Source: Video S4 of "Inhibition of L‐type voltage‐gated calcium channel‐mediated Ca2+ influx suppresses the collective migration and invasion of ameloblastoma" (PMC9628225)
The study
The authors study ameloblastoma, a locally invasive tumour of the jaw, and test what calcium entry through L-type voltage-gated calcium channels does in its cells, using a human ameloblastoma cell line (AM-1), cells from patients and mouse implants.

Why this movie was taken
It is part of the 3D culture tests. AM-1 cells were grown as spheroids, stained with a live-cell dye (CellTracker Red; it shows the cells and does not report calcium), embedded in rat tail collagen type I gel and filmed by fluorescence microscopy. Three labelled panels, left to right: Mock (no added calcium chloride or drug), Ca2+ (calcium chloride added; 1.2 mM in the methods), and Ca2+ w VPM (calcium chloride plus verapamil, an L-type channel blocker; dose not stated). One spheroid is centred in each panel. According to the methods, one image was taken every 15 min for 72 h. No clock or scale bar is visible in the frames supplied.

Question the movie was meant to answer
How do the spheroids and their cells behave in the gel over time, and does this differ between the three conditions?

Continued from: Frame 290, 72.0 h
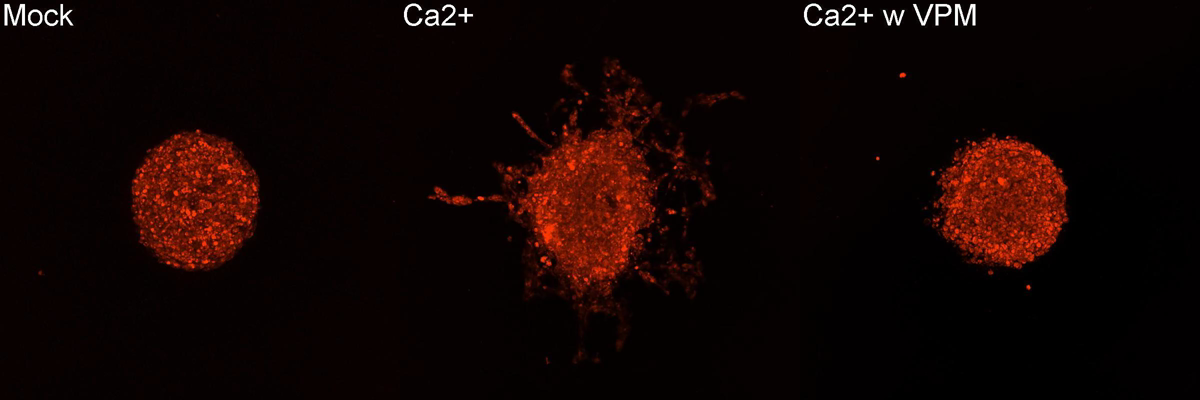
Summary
Invasion from these spheroids depends on a balance: cadherin junctions and cortical tension hold AM-1 cells together, while integrin grip and actomyosin pulling probably draw rim cells into collagen. The movie shows shape and position, so these molecules are inferred. At 0 h all three spheroids are compact. Until about 27 h cohesion wins: the calcium and verapamil spheroids tighten steadily, to about 93% and 94–95% of their starting width, while Mock loses only 1–2%. Rim cells meanwhile make small projections, and even the largest, a cone on the calcium spheroid, is taken back. From 28 to 35 h the calcium spheroid stops tightening, sends out a lasting flank strand and activates other sites; its body then regains its width. Strands lengthen and multiply, forming multicellular cords and looser, branching chains by 56.3 h. Cells travel outward and later back along the flank cord, and strands thin, part and refill, so invasion stays largely collective and single-cell escape unproven. By 72 h strands surround an elongated body. Mock stays smooth; verapamil develops a rough rim of small, rounded cells and one fine process, but no multicellular strands.

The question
The movie answers partly. The three spheroids look alike at 0 h, the two with calcium have visibly tightened by 14.4 h, invasion separates them by 34.6 h, and by 56.3 and 72.0 h only the calcium spheroid without verapamil has invaded the gel, on all sides. Added calcium is therefore associated with invasion, and verapamil with its absence. That fits a need for L-type calcium entry, but does not prove it: there is one spheroid per condition, calcium influx is not measured, verapamil has other targets, and no verapamil-only control is shown. The paper's Video S5 gives separate support: primary tumour spheroids given CACNA1C siRNA with calcium stay compact while scrambled controls spread widely, again in single fields. Toxicity, matrix effects and proliferation are not separated from motility here.

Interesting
First, calcium seems to do two things. Both spheroids with added calcium tighten, verapamil or not, yet only the one without verapamil invades. Calcium outside the cell could strengthen cadherins, which with actin compact other spheroids (PMC6361217), while entry through L-type channels may be needed to leave. The tightening is measured clearly, the cause a guess. Cadherin blocking, CACNA1C knockdown and repeats would test it.

Second, verapamil's rim is rougher than Mock's from about 27 h onward. The drug may stress surface cells into rounding, or calcium may loosen them by another route. One fine process, between about 50 and 65 h, shows that protrusion itself is not abolished. Verapamil alone, a death dye and E-cadherin staining would help.

Third, a bright cell moves out along the flank cord by about half the body's diameter from 48 to 63 h, then back by about half that distance while the tip stays put. A cord may be a path along which cells exchange places, not a fixed leader with followers. This is one cell; sparse nuclear labelling would show how common it is.

Fourth, the isolated cells far from the calcium spheroid barely move, but the nearest pair drifts toward it as it tightens and is overtaken by the front at about 37–40 h. The gel may be pulled in locally, or the pair may crawl or be attached. Beads in the collagen would tell.

Fifth, invasion lasts only after about 28 h, as tightening ends. Calcium might act slowly, through gene expression or collagen remodelling; in primary ameloblastoma cells Cav1.2 controls nuclear entry of the transcription factor NFATc1 (PMC9440535). Adding verapamil before or after 28 h, with protease or transcription inhibitors, could separate these.

